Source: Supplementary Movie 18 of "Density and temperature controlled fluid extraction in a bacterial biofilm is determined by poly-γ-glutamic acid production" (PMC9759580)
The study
The authors place small drops of Bacillus subtilis (NCIB 3610 and mutants derived from it) on MSgg agar, a biofilm-promoting medium, film the first hours of colony biofilm growth, and test the roles of secreted products, cell density and temperature.

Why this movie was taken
It belongs to the whole-colony imaging. The strain is most likely the epsA-O deletion, which cannot make the extracellular polysaccharide of the matrix; this is inferred from where the text cites the movie, as the caption gives only its number. A 3 µl drop was dried on the agar, which normally leaves more cells at the rim than inside. The view is brightfield, from below through the agar, with no fluorescent marker; grey levels reflect transmitted light only. Whole-colony images were stitched from several tiles, so straight seams may show. Temperature is probably 38 °C (not stated for this movie). Single panel; printed clock 0 to 198 min, 199 frames, about 1 min apart; whether 0 min is the moment of deposition is not stated. Scale bar 500 µm.

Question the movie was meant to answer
How do the appearance of the colony's interior and the position of its outer edge change over time, and where?

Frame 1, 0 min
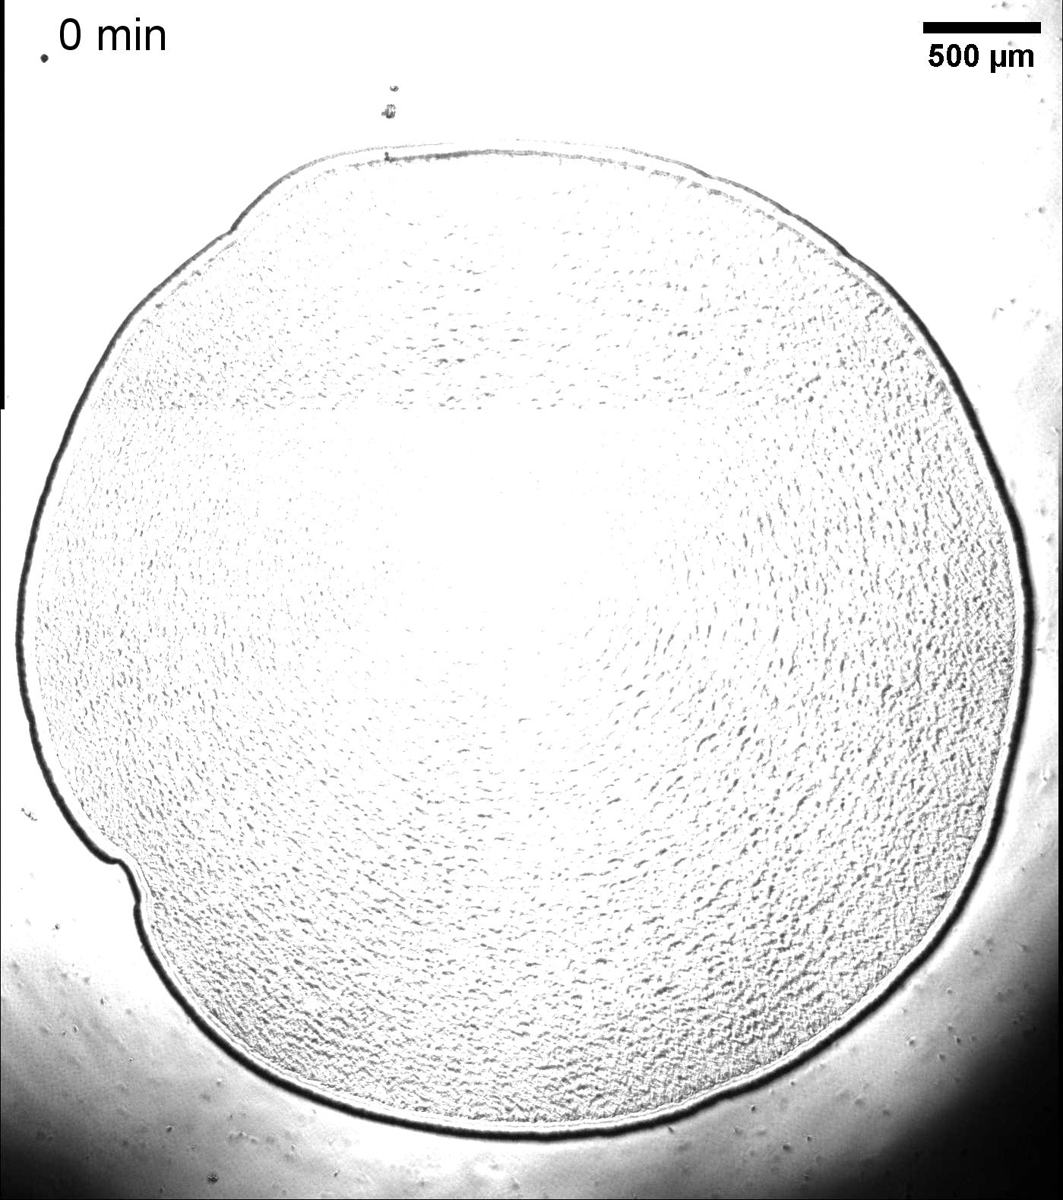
A drop of *Bacillus subtilis* has settled on biofilm-promoting agar, and its cells are starting to form a colony. In wild-type colonies, growing cells secrete a matrix of exopolysaccharide (EPS), TasA fibres and the BslA surface coat. How EPS aids spreading is debated: one view is that it draws water from the agar osmotically and swells the colony (reviewed in PMC6491038), another that spreading comes mainly from division at the periphery, which lack of EPS slows (PMC9486643). The surfactant surfactin lowers surface tension and eases movement of a wet edge (PMC4616241). This strain probably lacks *epsA-O*, so the movie asks how the interior and edge develop without EPS.

The population is still an open scatter, not a continuous film. Cells lie in separate patches, typically 15–50 µm long and so probably chains or clumps rather than single cells. They thicken toward much of the rim, the coffee ring expected when evaporation carries cells outward, although overexposure may hide some in the pale centre. About four in five elongated patches run parallel to the rim, perhaps aligned by the drying flow. The edge is a sharp, refracting boundary about 4.3 mm across, probably a step in liquid or cell-layer height. Its indentation, about 100 µm deep, suggests that the drop's contact line caught there during drying. One frame cannot show whether cells are growing or the edge is moving.

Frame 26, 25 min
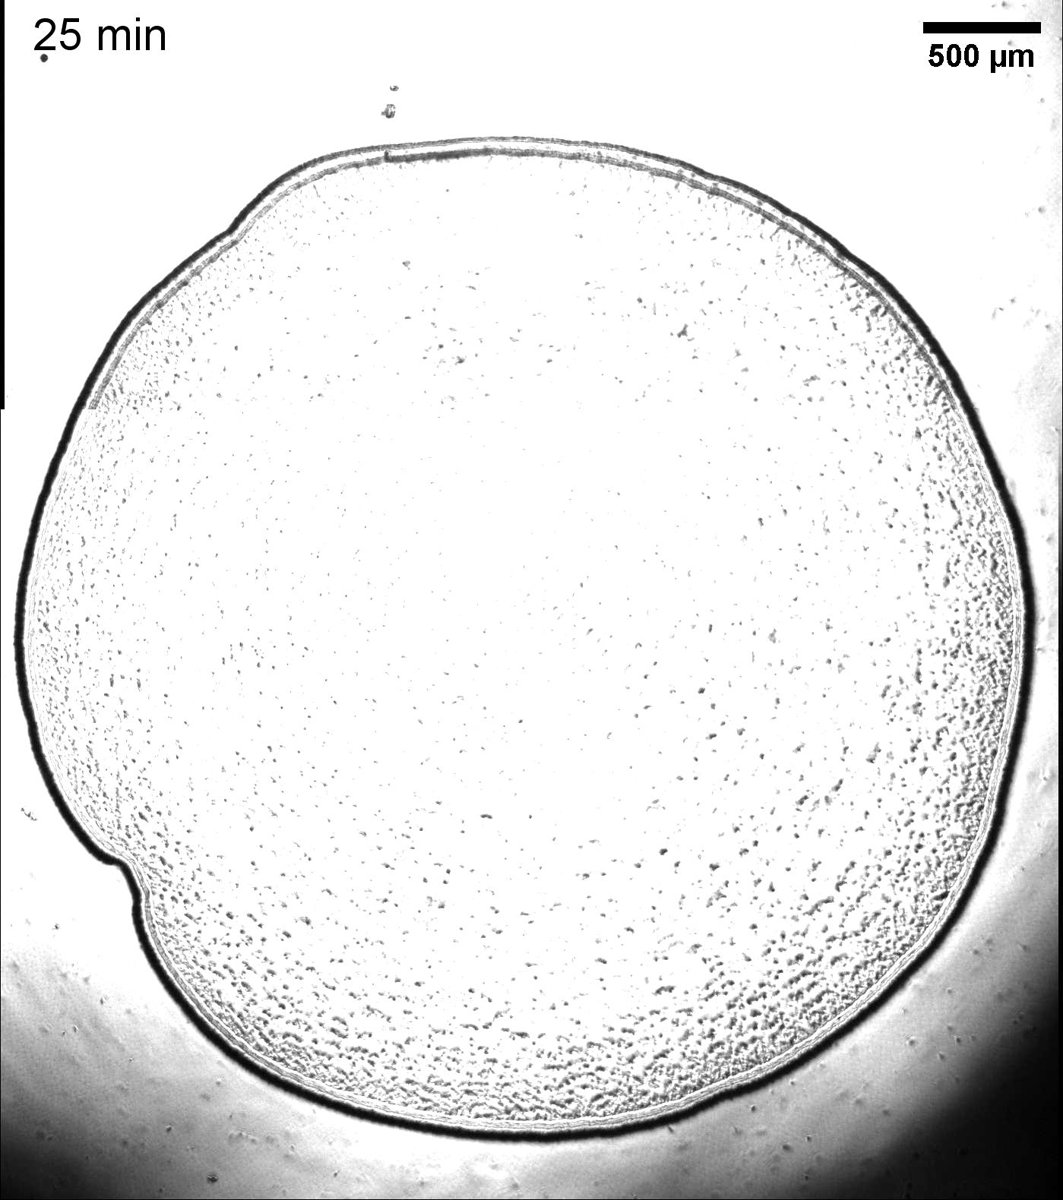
The colony is reorganising its surface rather than expanding. In the interior, the rim-parallel patches hold or slightly gain area for the first 10 min, then shrink into sparse, compact dots, losing over half their area by 25 min. A dense textured band persists near much of the rim and narrows as the clearing spreads outward. Many dots sit exactly where patches lay at the start, and nothing shifts from minute to minute, so the cells have probably stayed in place rather than swum away. Growth alone would add cover in 25 min, roughly one division at most. The outlines that fade may therefore be liquid menisci around small cell groups, flattening as the film between them thickens or its surface tension falls; with EPS probably absent, surfactin or other osmolytes could contribute. A focus shift remains possible, but a companion colony from the same study (Supplementary Movie 17, strain not stated) passes through a similar stage of isolated dots, which favours a real change.

The outer edge moves less than 10 µm and keeps its indentation, so spreading has barely begun. The formerly faint part of the rim and the line just inside it refract more strongly, perhaps because the film is building up and steepening there.

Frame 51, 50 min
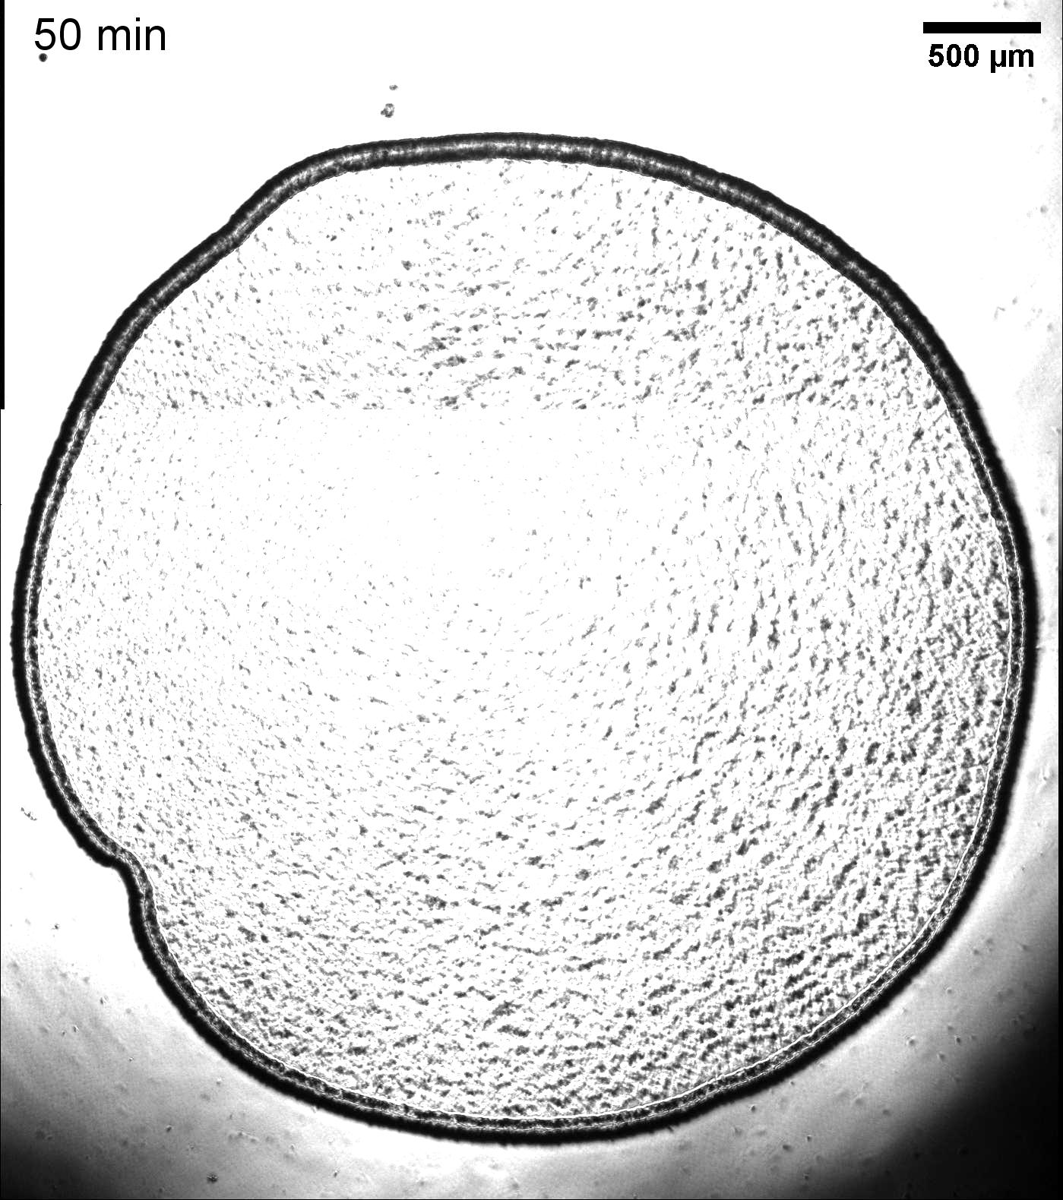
The colony's interior is repopulating with visible patches while its rim builds up. From about 29–33 min, compact dots enlarge and elongate again, first toward the rim and then inward, until patches, many of them rim-parallel, cover much of the interior. Several clusters in the upper interior thicken in place and the pattern stays fixed from minute to minute, so these are cell groups that remained attached where they settled. About one division could contribute, but probably not the whole change, since the area covered by patches rises several-fold; the film may also be thinning or reshaping so that its surface follows the cells. Patch visibility jumps at a tile seam, so it is not a cell count.

The rim's paired refracting lines darken and widen steadily all round. The colony is probably steepening or swelling there as cells grow and draw in water, perhaps through osmolytes other than EPS. Along the upper arc the two lines seem to merge within a single minute, at 46–47 min, but that whole image tile changes at once, so this step is probably a focus shift rather than growth. The outer boundary shifts by about 20 µm and keeps its indentation, so this is mainly thickening, with spreading just beginning.

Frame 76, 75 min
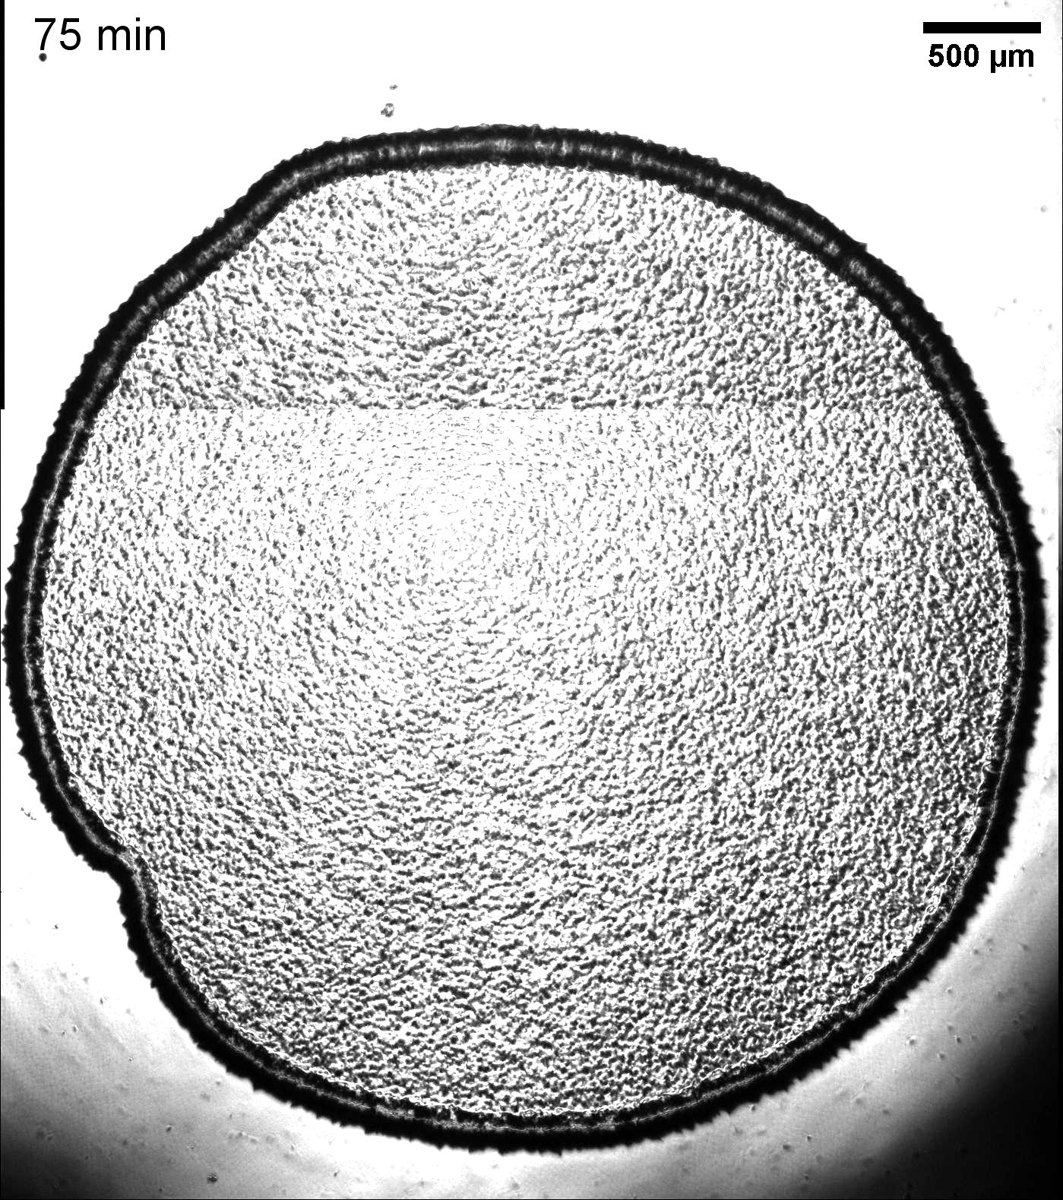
The colony is now filling in its interior and has begun to push its edge outward. Between the larger patches, finer cell clusters or chains appear and join into a dense granular mesh, fastest at about 58–67 min. It fills from the rim inward, with the pale centre lagging, though overexposure exaggerates that lag. The large rim-parallel patches lose their identity as the gaps around them fill. Growth probably contributes, since cells left denser near the rim would become confluent there first, but such rapid filling may also need the surface film to reshape around the cells.

The outer edge advances roughly 30 µm almost all round, keeping its indentation, and from about 62–67 min its smooth outline turns finely toothed. Cell chains or bundles are probably growing and pushing out individually, overcoming the contact line that held the edge; uneven wetting is an alternative. The dark rim also widens inward, consistent with continued thickening. If EPS is indeed absent, this first advance does not require it.

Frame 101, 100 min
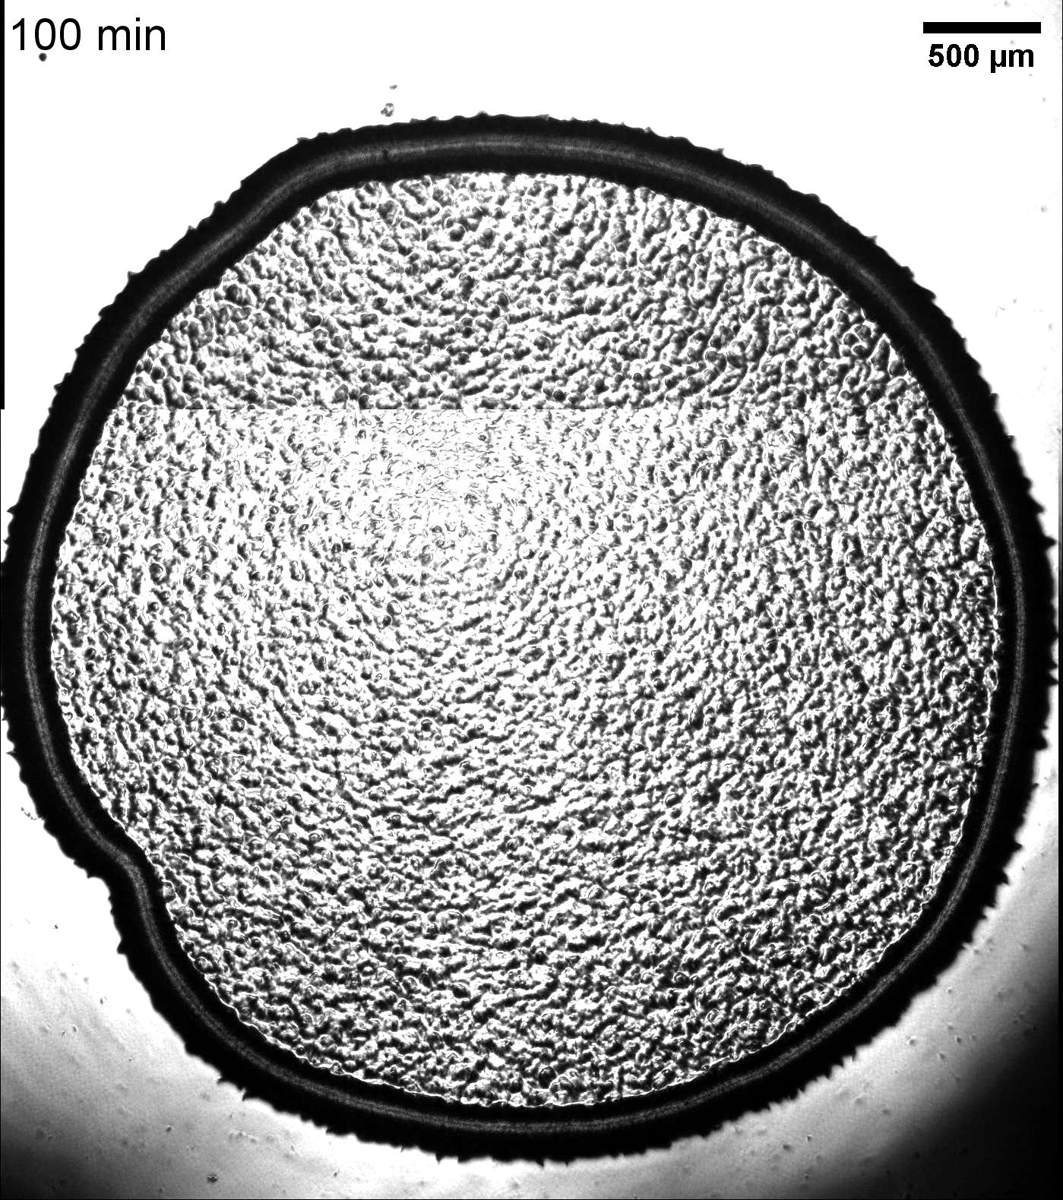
The colony is roughening into bumps while it keeps spreading slowly. Across the interior, the fine granular mesh coarsens steadily into fewer, larger rounded bumps, tens of micrometres across, that refract strongly. Neighbouring cell clusters are probably growing and merging under a shared liquid surface, which surface tension would round off; height is not measured, so these need not be stacks of cells. Interior cover approaches a plateau by the end, and the pale centre now carries bumps too, so its lag is shrinking. The bumps stay in place from minute to minute, so the cells are not yet visibly moving.

The outer edge advances about 30–45 µm nearly all round, roughly 1.5 µm/min. This is slow enough for pushing by growth, and lies between the rates reported for cell chains leaving wild-type and *epsH* mutant colonies (about 4.3 and 0.7 µm/min, in a different setup; PMC9486643). The teeth grow to their most prominent, as fewer, more distinct spikes, suggesting that some chains or bundles lead while the front between them catches up. The indentation persists at nearly its original depth.

The dark rim widens both outward and inward, and its beaded inner line becomes smooth and dim. A broader, steeper slope from a thicker cell layer would do this, though brightfield cannot measure height.

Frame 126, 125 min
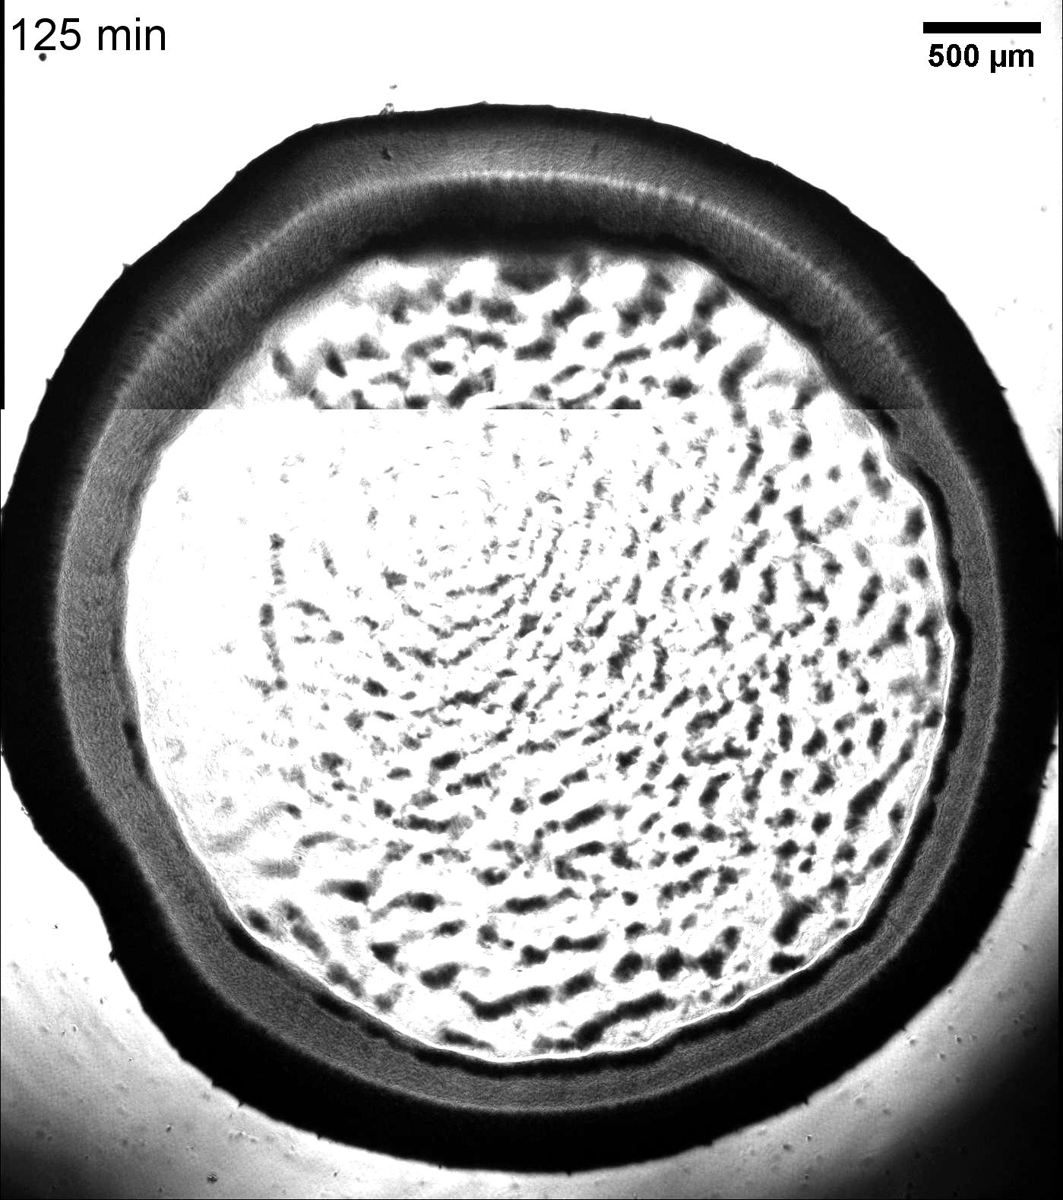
The colony's rim is turning into a fluid, moving layer that swells inward much faster than the edge advances. Fine grain within the paler part of the rim, static at 90 min, begins to rearrange between one minute and the next from about 108–115 min and is changing almost completely by about 120 min, while the interior bumps ahead of it stay put. Cells there are probably swimming in fluid drawn from the agar. In a companion colony from the same study (Supplementary Movie 17, strain not stated), the authors label the matching stage as fluid entering the dense coffee ring and then propagating inward.

The bumps merge from about 108 min and, after 117 min, give way to sparse dark patches and then clear areas, first beside the left and upper-left rim. Cells probably remain there: a thickening fluid film would smooth the surface that made them visible, though overexposure exaggerates the emptiness.

The inner rim boundary moves in roughly 200–300 µm, mostly in the last 10 min at tens of µm per minute, too fast for one division. The outer edge advances only about 45 µm and slows from about 2.5 µm/min to below 1 µm/min. Its teeth sink into a smooth line by about 118 min and the indentation shallows by roughly a third, as expected if fluid smooths the front. From about 120 min the pale line within the rim breaks into short radial ticks, the first sign of radial structure. If EPS is absent, this transition does not require it.

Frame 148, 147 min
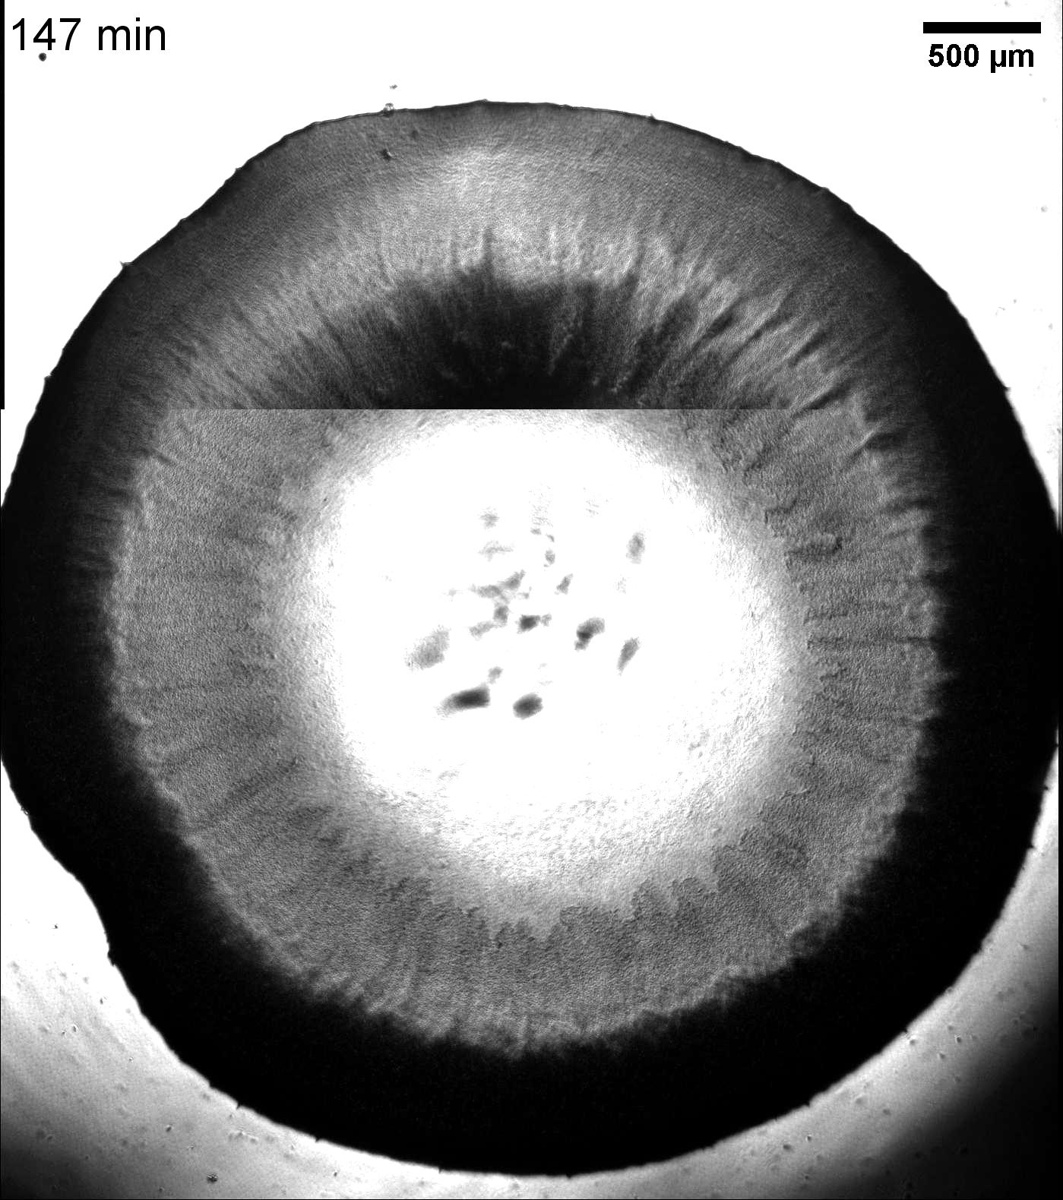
The colony is converting its interior into a continuous wet layer from the rim toward the centre, while outward spreading almost stalls. The inner boundary of the grey layer closes in by about 750 µm at a fairly steady 30–40 µm/min, but the outer edge moves only about 10 µm and keeps its indentation. The dark outer slope also broadens inward. Growth of about one division cannot carry a front this fast, so water uptake and fluid flow are likelier; the tilted fluid surface may be extending inward over a still-flat centre. As each region is covered, its fixed patches are replaced by fine grain that largely changes from one minute to the next, so cells there are probably set swimming, though single cells are not resolved.

Patches vanish just ahead of this boundary and survive last near the centre, supporting submergence or remixing, though overexposure could hide remaining cells. The short radial ticks in the layer lengthen into streaks, and its inner margin becomes scalloped. In the companion colony (Supplementary Movie 17) the authors call this stage the emergence of a fingering instability, and note that outward expansion has ceased by then. Surfactin-driven surface-tension flow or the motile suspension itself could drive it.

In other *B. subtilis* colonies, surface tension of water taken up from the agar restricts expansion (PMC4616241); the same may hold this edge while fluid spreads inward.

